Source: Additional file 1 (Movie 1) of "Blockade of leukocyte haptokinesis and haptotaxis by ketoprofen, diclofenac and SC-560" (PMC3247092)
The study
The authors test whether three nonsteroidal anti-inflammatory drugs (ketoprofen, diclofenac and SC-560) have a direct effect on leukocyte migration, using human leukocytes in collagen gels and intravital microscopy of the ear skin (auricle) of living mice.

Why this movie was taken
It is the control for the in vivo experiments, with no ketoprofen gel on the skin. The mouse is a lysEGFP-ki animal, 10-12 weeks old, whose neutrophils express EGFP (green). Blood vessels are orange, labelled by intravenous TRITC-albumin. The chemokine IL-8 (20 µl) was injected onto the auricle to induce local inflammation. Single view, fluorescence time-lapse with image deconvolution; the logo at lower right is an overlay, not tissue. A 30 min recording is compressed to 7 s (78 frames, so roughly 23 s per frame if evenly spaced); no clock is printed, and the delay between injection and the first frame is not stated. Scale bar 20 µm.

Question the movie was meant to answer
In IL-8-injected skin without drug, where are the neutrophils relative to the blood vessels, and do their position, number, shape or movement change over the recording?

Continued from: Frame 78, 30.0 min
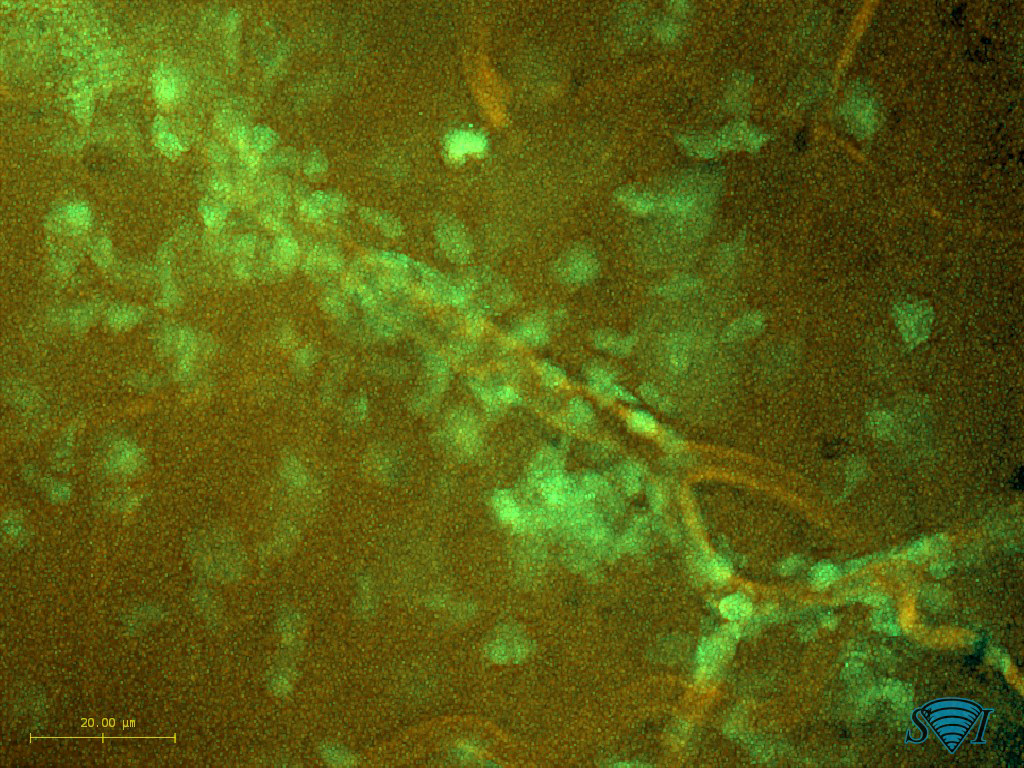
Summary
IL-8 probably acts through mouse CXCR2, and neutrophils respond by adhering to vessels, leaving them and crawling through the dermis. At 0.0 min they already crowd one central vessel, probably a postcapillary venule, and its fork, with about a dozen beyond. From about 1 to 9 min, individuals on both sides move off at roughly 3-5 µm/min, with bursts to about 14 µm/min, consistent with amoeboid crawling. The lower third of the central vessel looks thinner by 11.7 min, partly through a depth shift. One bright cell links the steps: between 13.6 and 16.0 min it probably rolls about 43 µm and arrests, from 17.1 min it elongates and slides off the plasma edge, at about 20.6 min it releases its rear, and by 30.0 min it has crawled to about 20 µm from the vessel's axis. At the fork, another cell keeps a stretched tail at the wall until about 22.2 min, then lets go. From about 16 to 20 min, neutrophils stream from the cluster's outer side. Further cells appear in or on vessels at 24.5, 28.4 and 30.0 min, probably delivered by blood. Dermal runs are stop-and-go and some reverse. The wall crowd and the cluster core persist.

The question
The movie answers the question partly. Without drug, neutrophils line the central vessel at 0.0 min, and many more lie in the dermis later, some 45-55 µm away. In one fixed area beyond 10 µm from the vessel's axis, separately visible EGFP-positive bodies rise from about 5 to 23 on the cluster's side and from about 8 to 15 on the other (first versus last 3 min), most steeply between 12 and 20 min; EGFP coverage around the vessel does not fall. Touching cells, focus and brightness make these counts approximate, but the cluster-side rise survives different thresholds. Position inside or outside the lumen is uncertain for many cells, and no passage through the endothelium itself is resolved. Rounded cells measure only about 4 µm across by the printed scale bar, small for neutrophils, and skin neutrophils elsewhere crawl at about 8 µm/min (PMC2645696), so absolute distances and speeds may be underestimated. With no uninjected skin or pre-injection frames, the movie cannot show that IL-8 caused the response, nor, alone, any effect of ketoprofen. The companion ketoprofen recording shows almost no EGFP-positive cells, but in a different field with a wider vessel.

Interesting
1. The cluster beside the branch keeps a dense core for 30 min while cells stream from its edge. It could be a swarm held by local signals, or cells pooled at an exit site that feeds the dermis. Persistence and shedding are clear, cause unknown. Test: volumetric imaging with labelled macrophages and basement membrane, plus LTB4-receptor blockade.

2. Two cells seem to finish leaving by releasing a stretched rear, one after minutes on the plasma edge. Elsewhere, CD31 signalling helps the rear detach from the outer vessel wall (PMC10431918), so rear release may pace departure here. I am fairly sure of the shape change, not of the mechanism. Test: label endothelial junctions and basement membrane in 3D, and block or stimulate CD31.

3. Dermal cells pause, fork, reverse and sometimes cross other vessels, so travel is outward overall but not uniformly. The IL-8 gradient may be shallow or uneven, or tissue fibres may guide the cells. I am fairly sure of the behaviour, not its cause. Test: 3D tracking with collagen imaging and labelled IL-8, compared with CXCR2 blockade and saline injection.

